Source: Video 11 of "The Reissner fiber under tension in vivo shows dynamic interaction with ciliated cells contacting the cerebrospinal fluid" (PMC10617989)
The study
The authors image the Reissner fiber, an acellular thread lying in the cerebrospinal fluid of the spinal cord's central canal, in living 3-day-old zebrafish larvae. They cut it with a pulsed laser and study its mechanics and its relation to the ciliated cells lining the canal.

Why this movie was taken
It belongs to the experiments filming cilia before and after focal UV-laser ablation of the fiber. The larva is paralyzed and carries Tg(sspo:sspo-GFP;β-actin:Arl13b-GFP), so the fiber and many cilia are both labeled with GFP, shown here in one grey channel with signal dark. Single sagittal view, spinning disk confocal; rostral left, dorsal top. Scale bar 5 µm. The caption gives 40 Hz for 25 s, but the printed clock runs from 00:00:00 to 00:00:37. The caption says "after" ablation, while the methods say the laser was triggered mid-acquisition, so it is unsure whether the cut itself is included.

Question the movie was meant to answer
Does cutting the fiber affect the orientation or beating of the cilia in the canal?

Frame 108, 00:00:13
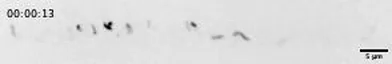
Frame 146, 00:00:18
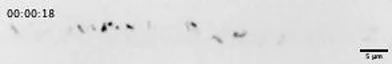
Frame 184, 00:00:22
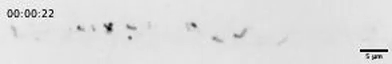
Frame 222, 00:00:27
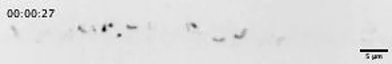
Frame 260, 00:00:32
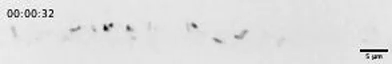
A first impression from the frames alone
The caudal fiber-touching cilium responds in two stages: a ventral dip, then a lasting dorsal tilt. Frames: in frames 108-120 its free caudal end dips across the fiber's former level in a wave or arch. By about frame 137 and to the end it is mostly cupped or tilted with that end dorsal. The notes put the mean tilt change at about 15-20 degrees. Inference: the first stage could be entry into the space the thread had occupied. The delayed second stage looks more like a new beat plane or changed surrounding flow than simple elastic release. It is opposite in sign to the late average tilt of its rostral neighbour, so a mean over all cilia could hide it.

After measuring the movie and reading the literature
One cilium changes posture twice after fiber cut
In one fish, one cilium of two at the cut thread swung downward across the thread's former place in the first frame after the cut and about 30 frames later took a lasting upward tilt, but some cilia beside an uncut thread shift by similar amounts, so the cause is open.

What is missing comes first: there is one cut, in one fish, with no off-fiber laser shot, and sampling too slow for the beat. Two tests went against a general reading. The neighbouring cilium at the fiber does not change at the cut beyond its own earlier range, and in another movie cilia often lie on both sides of an intact fiber in projection.

The Reissner fiber is a taut thread in the spinal canal among beating cilia. Here the laser frame is 107 and the fiber is gone at 108. The first reader saw the caudal of two cilia at the fiber dip ventrally, then tilt dorsally. Frame-by-frame tracing confirms this for that cilium. Its tip-to-base angle is +1.6° before the cut, -12.8° in frames 108-120 and +11 to +14° from 137. Change points fall at 108 and 139, none earlier. The step at the cut, -14.8°, exceeds the largest earlier step of the same cilium, 6.8°. Drift, focus and fiber subtraction do not explain it.

For this cilium the first stage fits release from the fiber: its tip was ventral of the fiber in 1% of frames before and 69% just after. That is 1 of 2 cilia. The neighbour crosses dorsally more often after the cut (34% against 6.6%), but its angle step is matched by 39% of its own pre-cut steps, so I do not count it as support. Nor is the fiber a general wall: 5 of 14 Video 10 boxes show signal on both sides of it in over a quarter of frames.

The second stage is real but its cause is untested. Loss of a barrier does not require a reversal 30 frames later. In Video 10, with the fiber intact, 6 of 14 boxes contain a 29-frame step as large as that at the cut, though only 2, both noisy, reach the size of the second step. One clear cilium there drops into an arch and recovers. A shared flow change is not favoured, since no other box moves beyond its earlier range at 139. A new beat plane cannot be judged in one section.

The paper finds no mean tilt change over 76 cilia, using time-averaged images, and plots individual before and after values. It already reports contact and orientation linked to fiber position. Mutants without fiber have normal tilt. What is left as new is one cilium's signed time course. The decisive test is the same tracing on many cilia, touching and not, with off-fiber laser shots.

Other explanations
1. Spontaneous switching gives both stages. For: about 6% of pooled Video 10 steps are as large as the cut step; the in-plane cilium at x about 300 drops into an arched posture and returns with the fiber intact, 29-frame range 29°. Against: this cilium was quiet for 106 frames and changed on the first post-cut frame. For the larger second step (about 28.5°), 2 of 14 Video 10 boxes reach it, both noisy. About 30%.
2. Laser heat, light or shock. For: stage 1 begins right at the shot; no off-target control. Against: 5 other cilium boxes in this movie show no step clearly beyond their own pre-cut maxima at the cut, though several are noisy and would hide a small one. About 15%.
3. Changed surrounding flow sets the late tilt. For: the neighbours turn opposite ways near 134-139 (smoothed correlation -0.46 after the cut). Against: correlation is +0.38 from 139, the rostral cilium flips back at about 161 and 191, and 0 of 5 other boxes steps beyond its pre-cut maximum at 139. About 10%.
4. Change of beat plane or focal plane. For: reach about 1 px shorter and signal 7% lower in stage 2, gradually. Against focus: no landmark jump. Beat plane cannot be tested in one section.
5. Undersampled beat. Real for frequency (peaks wander); unlikely for an offset lasting 160 frames with drifting phase. About 5%.
6. Tracing error from fiber signal: rejected.

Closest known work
Nearest: PMC10617989 (source, opened). Same: movie, fiber-cilium contact, orientation depending on fiber position, no mean tilt change. New here: only the signed, frame-by-frame posture of one cilium after one cut.
PMC6089837 (opened, passages): scospondin mutants without fiber at 30 hpf have normal tilt and beating. Differs: chronic loss, embryo.
PMC6989091 (opened, passages): central canal cilia beat up to 45 Hz, some near 13 Hz with irregular patterns. Same: irregular beating without a cut. Differs: no cut, no posture switching reported in the passages read.
Searches on obstacle removal and beat modes found only algae, sperm and general cilia papers, such as PMC11621555 and PMC3973360 (not opened).

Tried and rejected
Withdrawn from my first report: that the rostral neighbour independently supports barrier release. Its step at the cut is within its own pre-cut range, although its tip is dorsal of the fiber more often just after (34% versus 6.6%). Also withdrawn: the x about 128 dorsal cilium as clear evidence of a laser or flow effect, and any claim about cilia on opposite sides cancelling in a mean.
Rejected: focus or drift jump at 139; duplicate frames; fiber signal biasing the trace; dorsal drift before the cut (the slight trend from 97 is ventral, p=0.67); all cilia turning together at 136. Beat frequency not interpreted, undersampled. Boxes x433 and x998 in Video 10 are noisy (angle s.d. 45° and 24°) and inflate its step counts.

